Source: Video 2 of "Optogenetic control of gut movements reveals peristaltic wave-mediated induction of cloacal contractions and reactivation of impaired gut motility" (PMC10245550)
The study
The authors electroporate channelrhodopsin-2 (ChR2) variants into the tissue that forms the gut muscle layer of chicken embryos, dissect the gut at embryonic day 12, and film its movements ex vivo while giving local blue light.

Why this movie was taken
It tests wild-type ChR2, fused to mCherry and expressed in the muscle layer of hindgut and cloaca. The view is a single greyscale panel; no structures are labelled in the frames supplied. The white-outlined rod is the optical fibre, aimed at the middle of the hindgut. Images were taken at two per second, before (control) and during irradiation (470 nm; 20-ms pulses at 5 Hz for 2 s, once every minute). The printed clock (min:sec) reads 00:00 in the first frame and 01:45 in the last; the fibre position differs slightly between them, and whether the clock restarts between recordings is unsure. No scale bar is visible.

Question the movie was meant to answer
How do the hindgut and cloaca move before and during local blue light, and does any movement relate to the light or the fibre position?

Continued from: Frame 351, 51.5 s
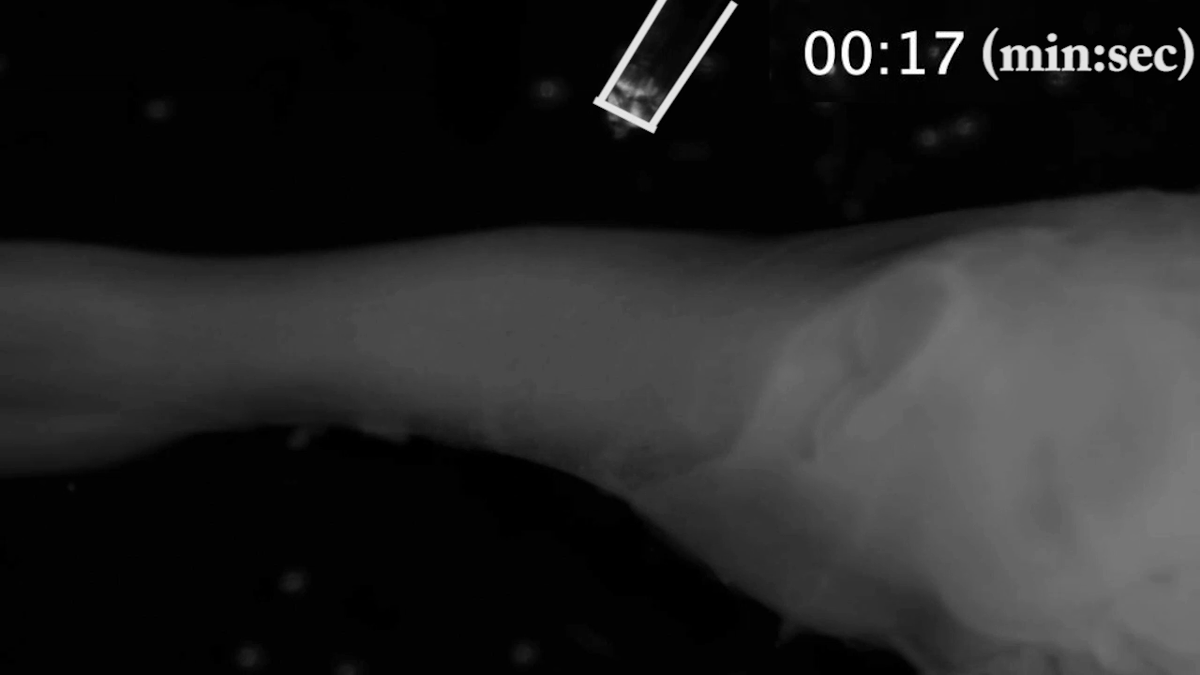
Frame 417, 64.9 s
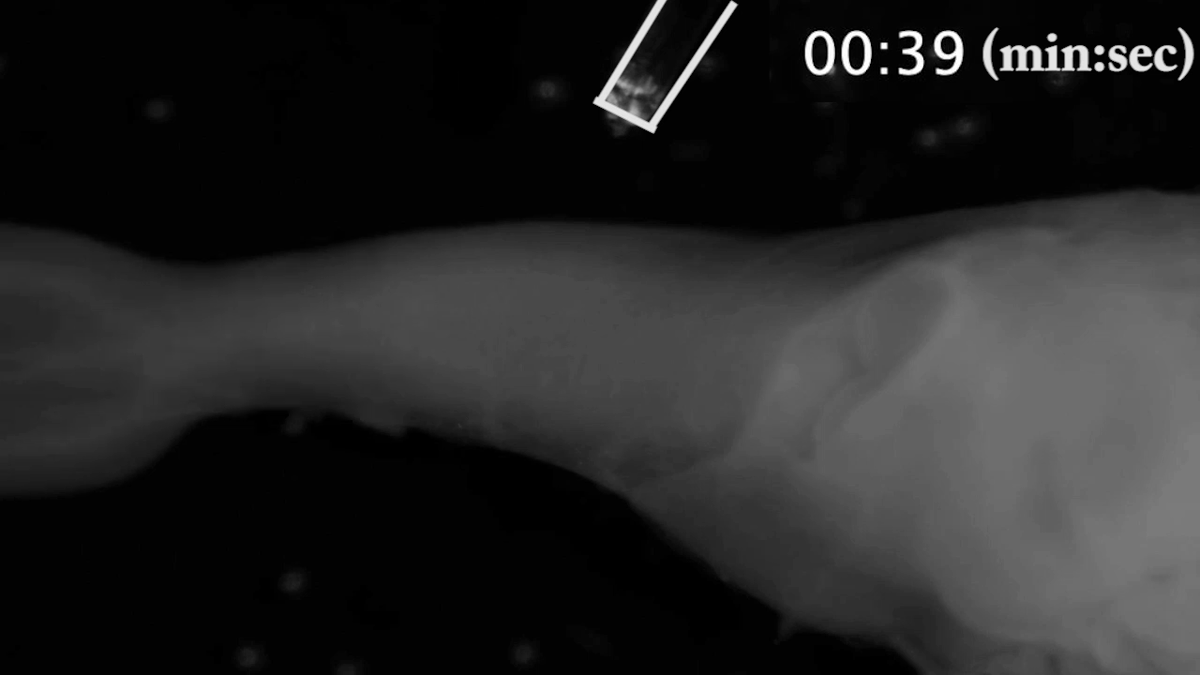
The hindgut is filling from its oral end again, as it did before the spontaneous wave in the baseline, while the muscle beside the fibre has made no visible response to the first train. The whole preparation stays still until about 00:35, some 18 s after the light. By 00:39 the oral segment has ballooned on both flanks, its lumen showing a rounded front and lengthwise folds. The waist has drawn in by about 12% of its resting width, on both flanks, which suggests a ring of circular muscle tightening there.

The mid-hindgut stays full, shifting only slightly, and the cloaca does not contract. Smooth muscle should have shortened within a few seconds, so delay now looks less likely than failure of this train, perhaps because too few coupled cells reached threshold. The late onset away from the fibre favours intrinsic pacing, with fluid probably pushed in by a contraction out of view. A slow, indirect effect of light cannot be excluded from one train.

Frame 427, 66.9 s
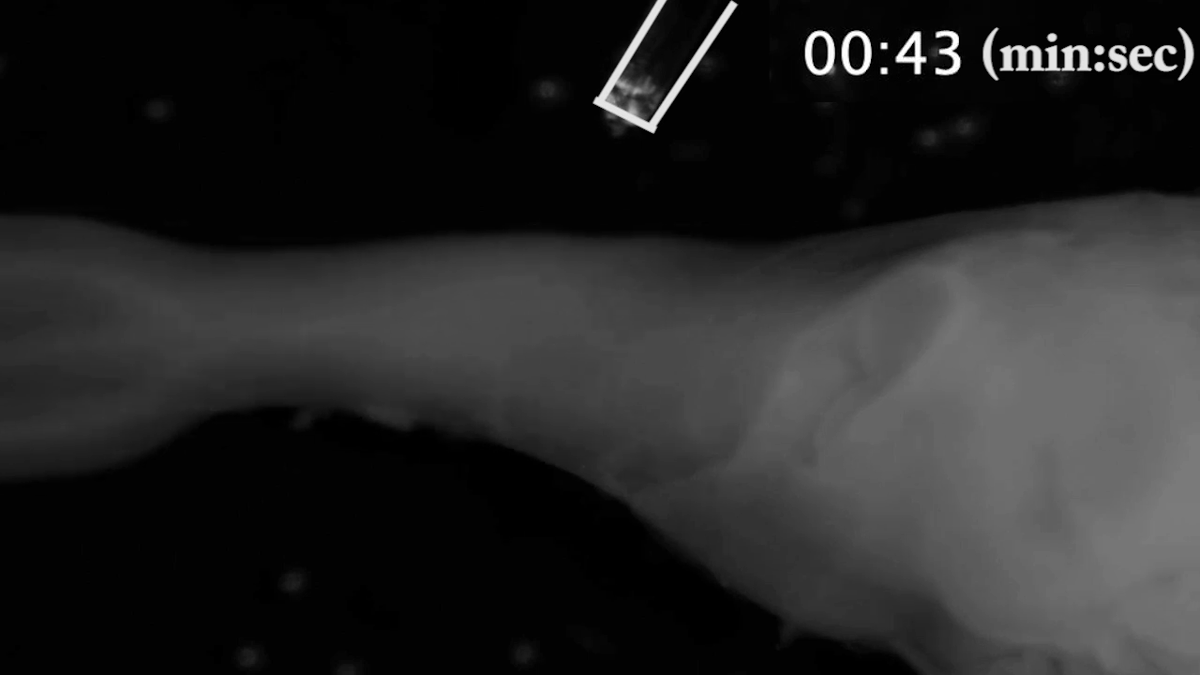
The narrowing is now travelling along the hindgut toward the cloaca, repeating the baseline wave. The flank facing the fibre first flattens at its oral shoulder, around 00:40 to 00:41, and by 00:43 the loss of fullness has spread through the mid-hindgut beside the fibre. Behind it, the waist widens again, mainly on the fibre side, so muscle there is probably relaxing while the next bands of circular muscle shorten, as expected of excitation passing between coupled cells.

The swollen oral segment shrinks slightly, and its lumen front becomes more tapered and points into the reopening waist. Some fluid may be starting through, but no open lumen is clear beyond it.

The cloaca stays still until the last moment, when it and the junction shift very slightly away from the fibre, as they did at the start of the baseline pull. The muscle beside the fibre therefore can shorten visibly, over 20 s after the train, but only after the oral segments. That makes a general inability to contract a poor explanation for the failed light response, and favours intrinsic pacing for this wave.

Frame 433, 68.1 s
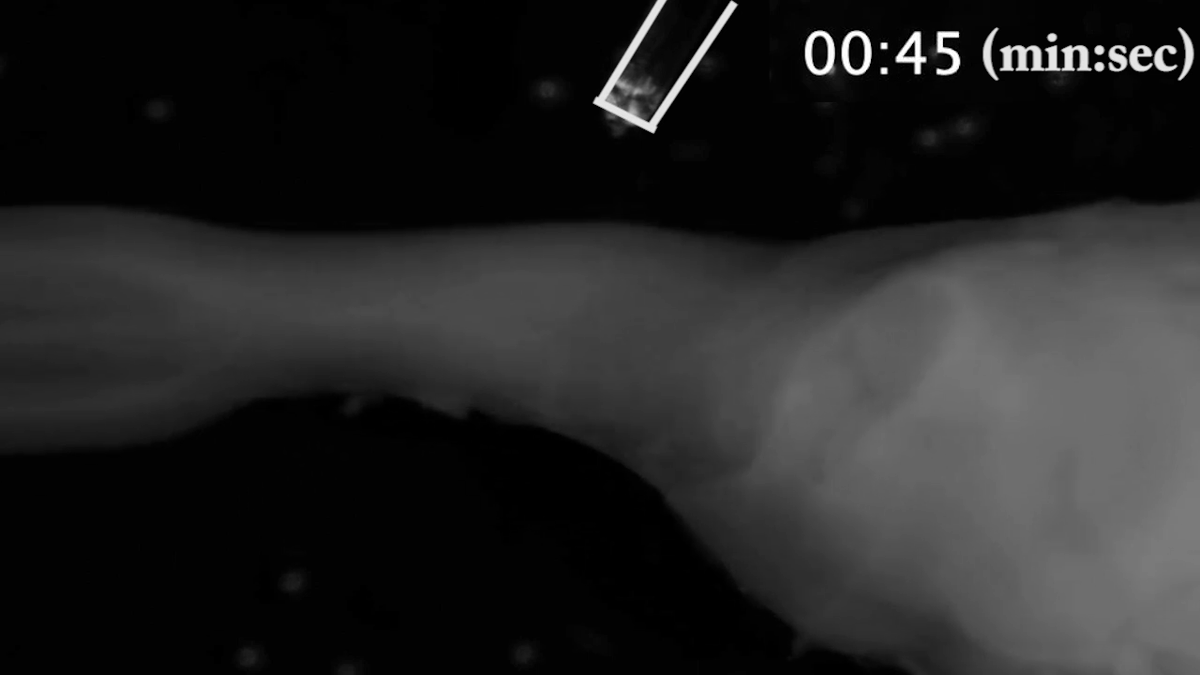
The cloaca has probably contracted as the wave reached the end of the hindgut, hauling the hindgut toward it. Still within 00:43, the whole tube jumps: wall specks near the waist are drawn toward the cloaca all at once, and by 00:45 they have travelled about a third of the waist's width. This starts along the tube and in the visible cloaca together, unlike the band-by-band narrowing just before, and follows the waist's tightest point by about 4 s, as in the baseline. Other work on E12 gut shows the same abrupt pull when an arriving wave sets off the cloaca (PMC8874353).

The cloaca itself is deforming: its inner folds blur and shift by different amounts, and its border on the fibre side drops. No ring closes on the visible outline, but much of the chamber is out of view. Specks travel much farther than the junction, and the tube between becomes both shorter in view and narrower, by about an eighth beside the fibre, so longitudinal or circular muscle may be contracting there, or tissue bending out of the plane.

The oral segment shrinks further and its lumen front blurs. The bar is absent and the light train ended over 25 s earlier, so this repeat of the baseline sequence still favours an intrinsic origin.

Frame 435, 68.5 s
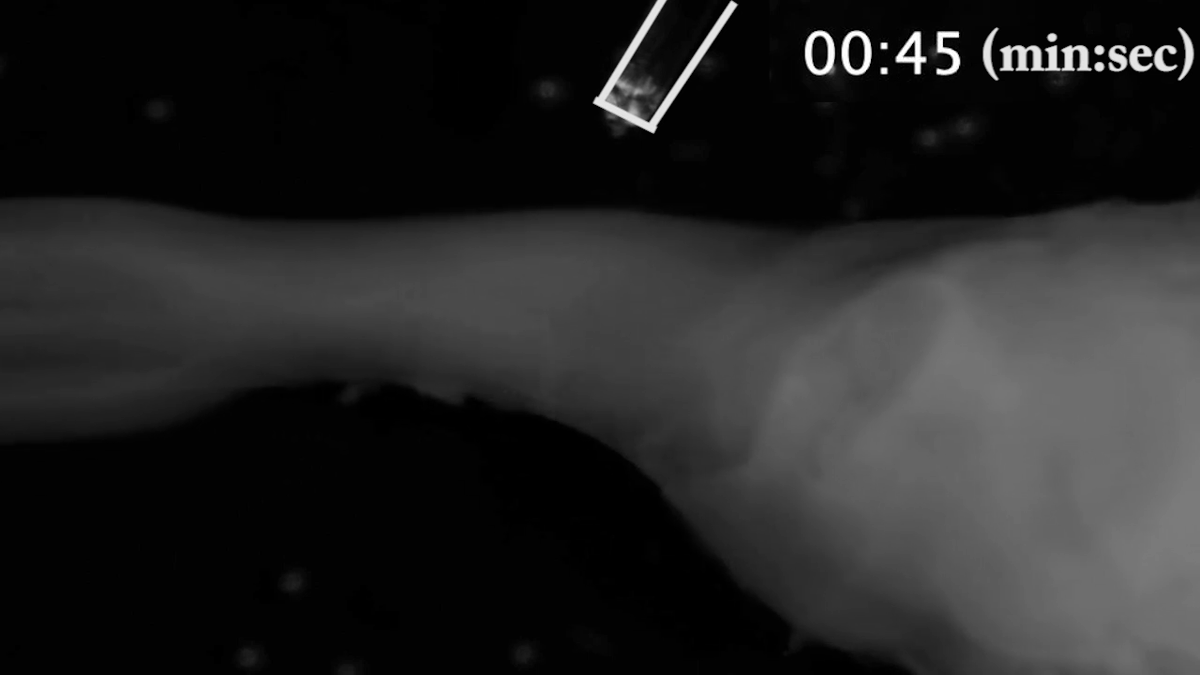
The cloaca's probable contraction has passed its peak, and the hindgut is starting to be released. The printed clock stays at 00:45, yet within that second deep landmarks in the cloaca and the wall specks begin to slip back orally. The dip on the flank facing the fibre becomes clearly shallower and the tube at the junction widens, as if the muscle there were lengthening again.

The rest of the hindgut swings toward the fibre and stays narrow, so this is bulk movement rather than a new ring of contraction. Release of a pull on a tube that is free at its sides could make it swing; uneven longitudinal tension or rolling could do so too, and could account for part of the shallower dip.

The cloaca is not still. Its oval fold, near the side facing the fibre, shifts toward the hindgut more than its neighbours do, so the chamber is changing shape inside even though its outline shows no constriction. No light marker is present, so nothing here links the movement to ChR2.

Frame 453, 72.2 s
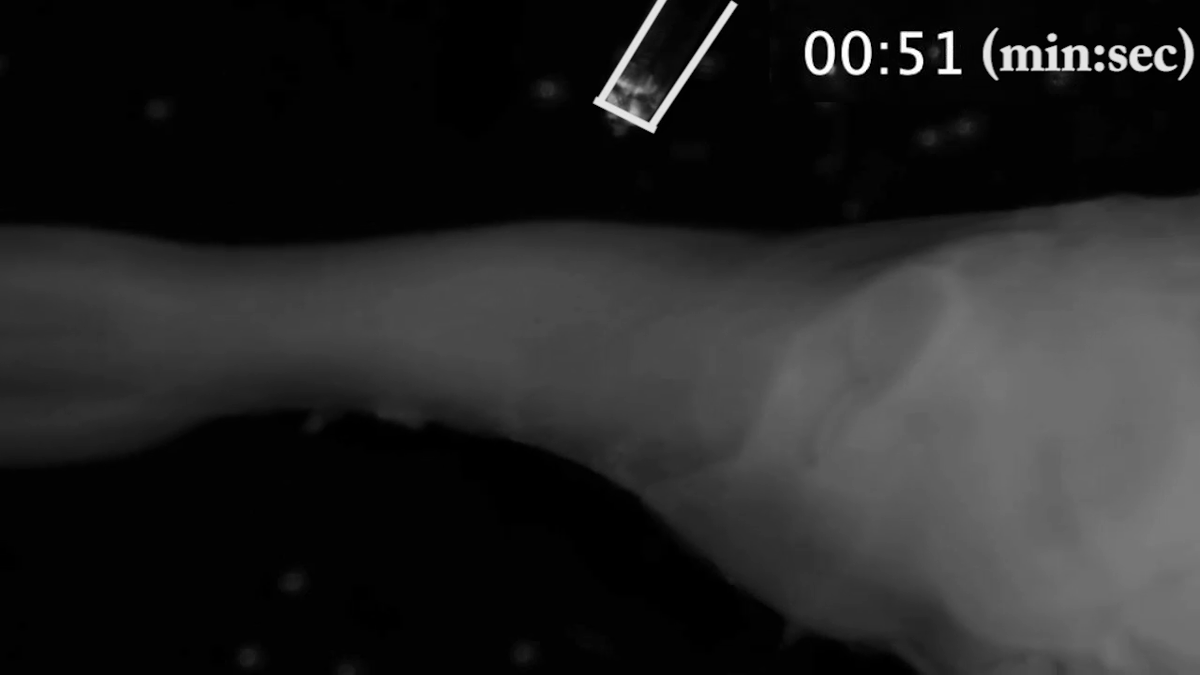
The cloaca is relaxing and the hindgut recoils from the pull. The swing toward the fibre peaks around 00:46. Wall specks then move back orally and away from the fibre, quickly until about 00:49 and more slowly to 00:51. They retreat farther than the junction, so the tube between them lengthens again. This decelerating return fits elastic recoil as muscle tension falls, much as after the baseline pull, although unbending could contribute.

The mid-hindgut beside the fibre recovers more than half of its lost width, which suggests that circular muscle there is relaxing at the same time. The oral segment moves bodily with little change in width, so no new ring of contraction is evident.

The cloaca's border on the fibre side lifts, its inner folds sharpen again, and its landmarks drift back nearly to where they began. Its change therefore came and went with the pull on the hindgut. Movement alone cannot show which tissue drove the other, but the match to pulls that vanish when the cloaca is removed (PMC8874353) favours a contracting cloaca over a passively tugged one. No light marker appears, so this is recovery from a probably spontaneous wave.

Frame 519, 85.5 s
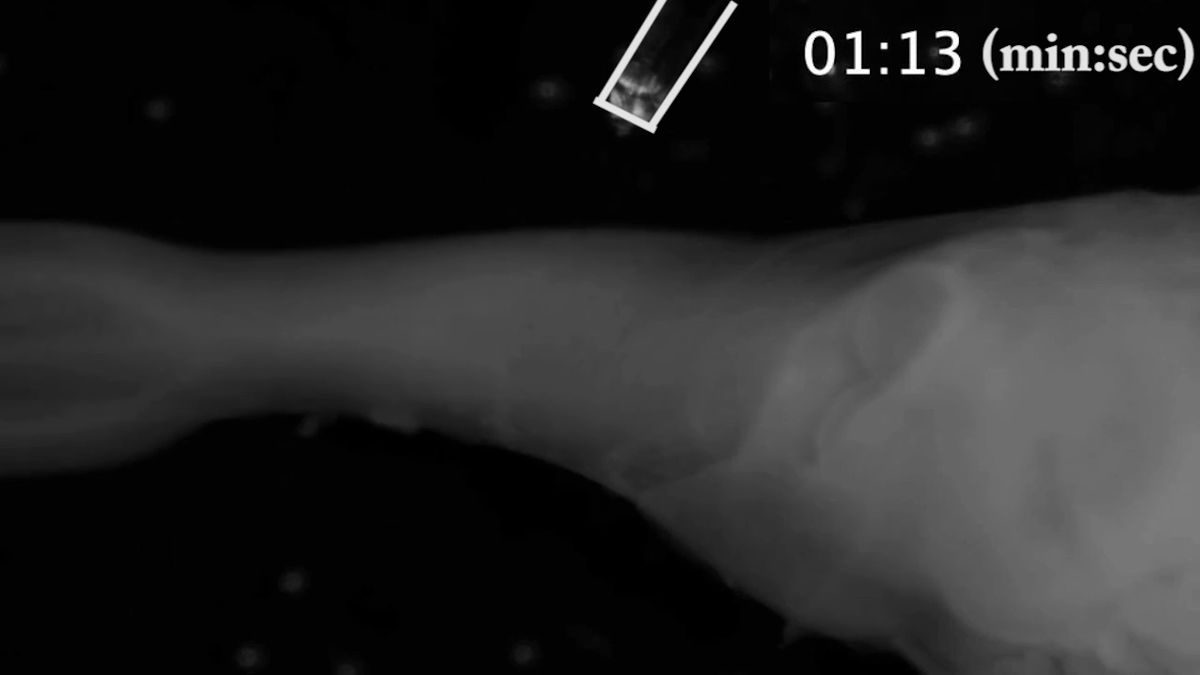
The hindgut has fired another intrinsic wave before the next light train is due, and it is dying out beside the fibre. From 00:51 the wall finishes settling and the gut stays nearly quiet, its oral lumen only becoming a little more distinct, until about 01:06. By 01:08 the oral segment has swollen with a rounded lumen front and the waist is tightest, drawn in on both flanks. The narrowing then runs to the mid-hindgut, flattening its fibre-side flank most at about 01:10 to 01:11. By 01:13 the waist has reopened, the oral segment has shrunk, and more than half of the mid-hindgut's lost width is regained, so muscle there is already relaxing.

Cloacal to the fibre the tube has barely narrowed. The two earlier waves were followed by a pull from the cloaca about 4 s after the waist was tightest; here that moment, about 01:12, passes with the cloaca still. A wave that fades first may give the cloaca no trigger.

This wave comes about 29 s after the last, while none appeared in this recording's first 35 s, so pacing is probably somewhat irregular. With no light marker, light is not needed for each wave. A train near 01:15 would meet relaxing, perhaps refractory, muscle.

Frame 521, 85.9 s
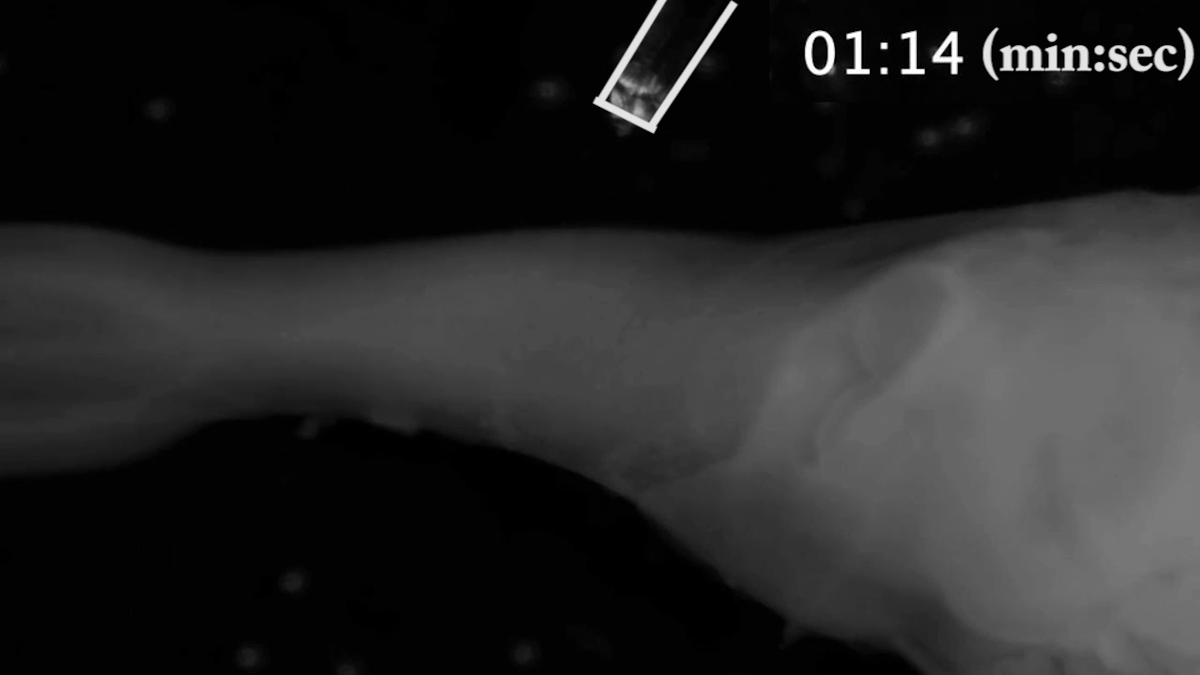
The hindgut goes on relaxing at 01:14, and the wave advances no farther. The oral segment slims a little and its lumen becomes fainter and more tapered, so that stretch is probably still emptying. The mid-hindgut regains a little more width, and the flank where the hindgut meets the cloaca does not draw in. The waist stays reopened, and the cloaca holds still, well past the moment when the two earlier waves were followed by its pull.

In early chick guts, other work notes that many waves vanish before reaching the end (PMC11903454), so this fading need not mean damage. The distal muscle may not have recovered fully from the strong contraction at 00:43, or too few coupled cells may have been excited to carry the wave on.

No light marker has appeared, so neither the wave nor its failure needs ChR2 to explain it. If the second train comes a minute after the first, it is due almost at once and will reach a nearly settled gut. Tightening that began beside the fibre would now stand out, because no wave is left to produce it.

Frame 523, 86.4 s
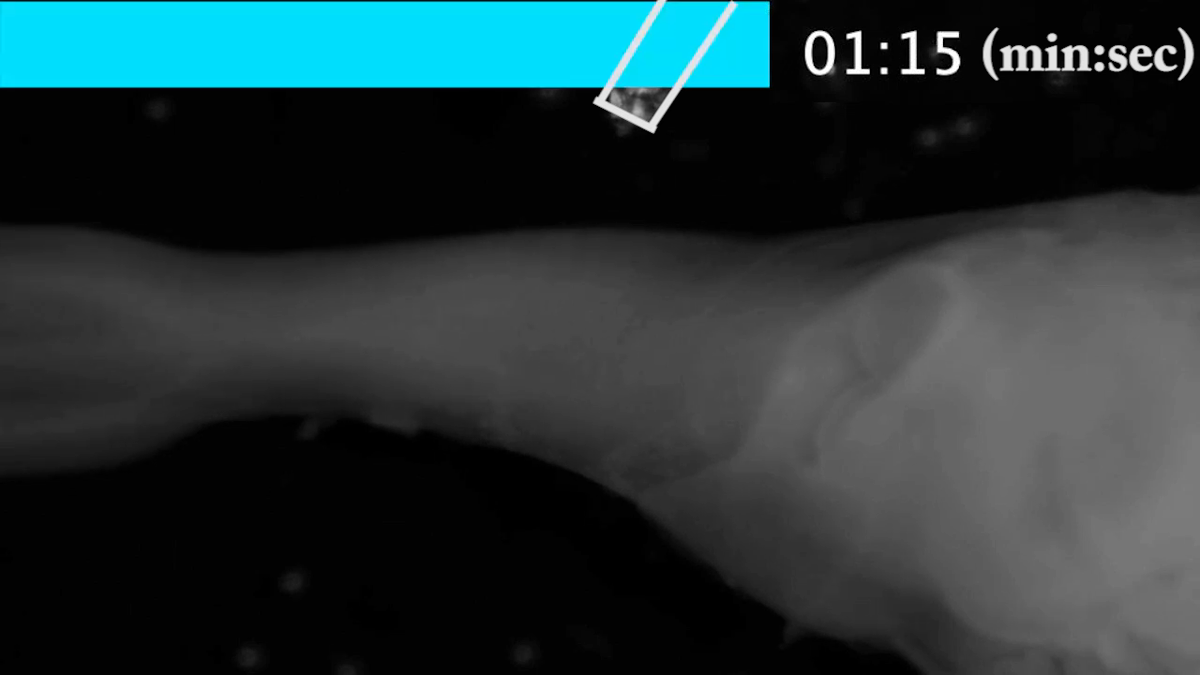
The second light train is starting as the hindgut finishes relaxing from its faded wave, and the muscle has not visibly responded. The irradiation marker returns at 01:15, one minute after the first, which confirms the schedule. The waist, the flank facing the fibre and the cloaca all keep nearly the same shape, and the fibre tip shows no flare, so no pulse was caught in this exposure.

Stillness is expected this early, since force lags behind ChR2 opening. The muscle's state differs from the first train, though: bands beside the fibre were narrowest about 4 s earlier, so some of their calcium channels may still be inactivated and added depolarisation might do little. Alternatively, residual calcium could make them easier to recruit.

Because this wave stopped beside the fibre without a pull from the cloaca before the light came on, the light cannot be the reason it failed. A new narrowing beside the fibre, or a late cloacal pull, would be hard to credit to the old wave.

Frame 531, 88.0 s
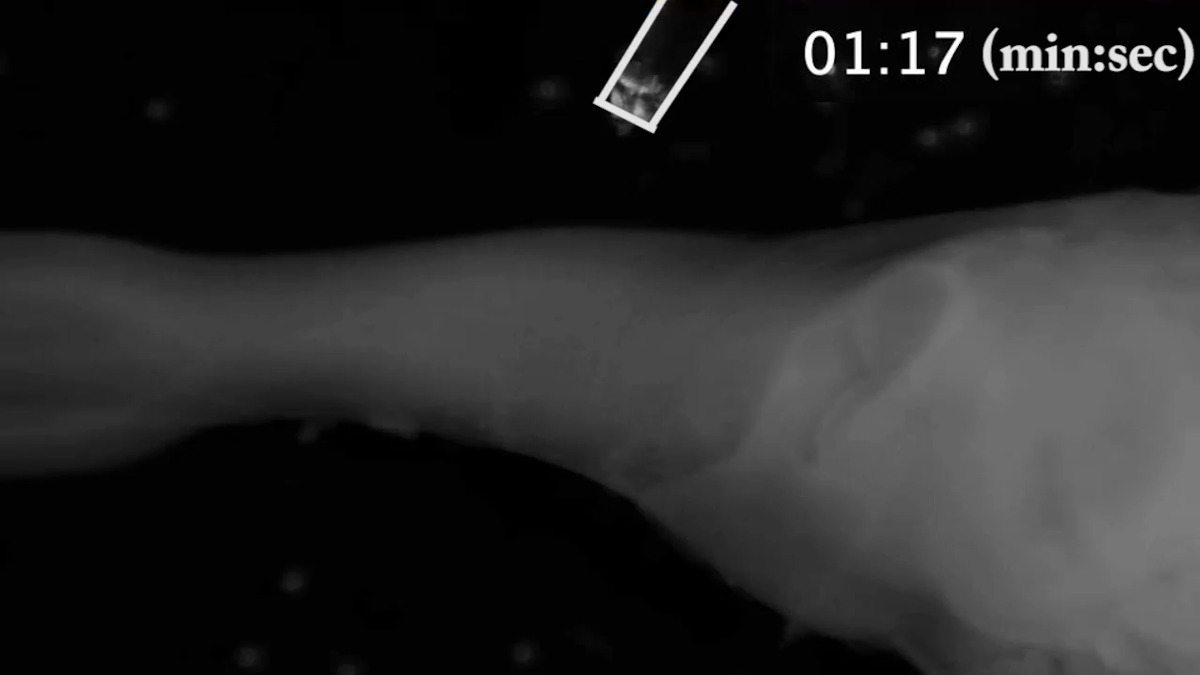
The second light train has ended without a visible hindgut contraction, while the oral segment goes on slimming slightly, mainly by its fibre-side flank settling inward. At 01:16 the fibre tip flares and the facing wall brightens faintly, as in the first train, so one exposure probably caught a pulse that reached the tissue. The bar is gone later in 01:17, yet the muscle beside the fibre does not tighten; it only regains a trace of width, continuing the relaxation from before the light. The waist and cloaca barely change, and no cloacal pull follows.

Two trains have now failed to move the wall during illumination, once in a quiet gut and once in a gut settling after a wave. Refractory muscle could explain the second but hardly the first; too little depolarisation, from low ChR2 expression or weak light, could explain both. A delayed response remains possible over the next few seconds.

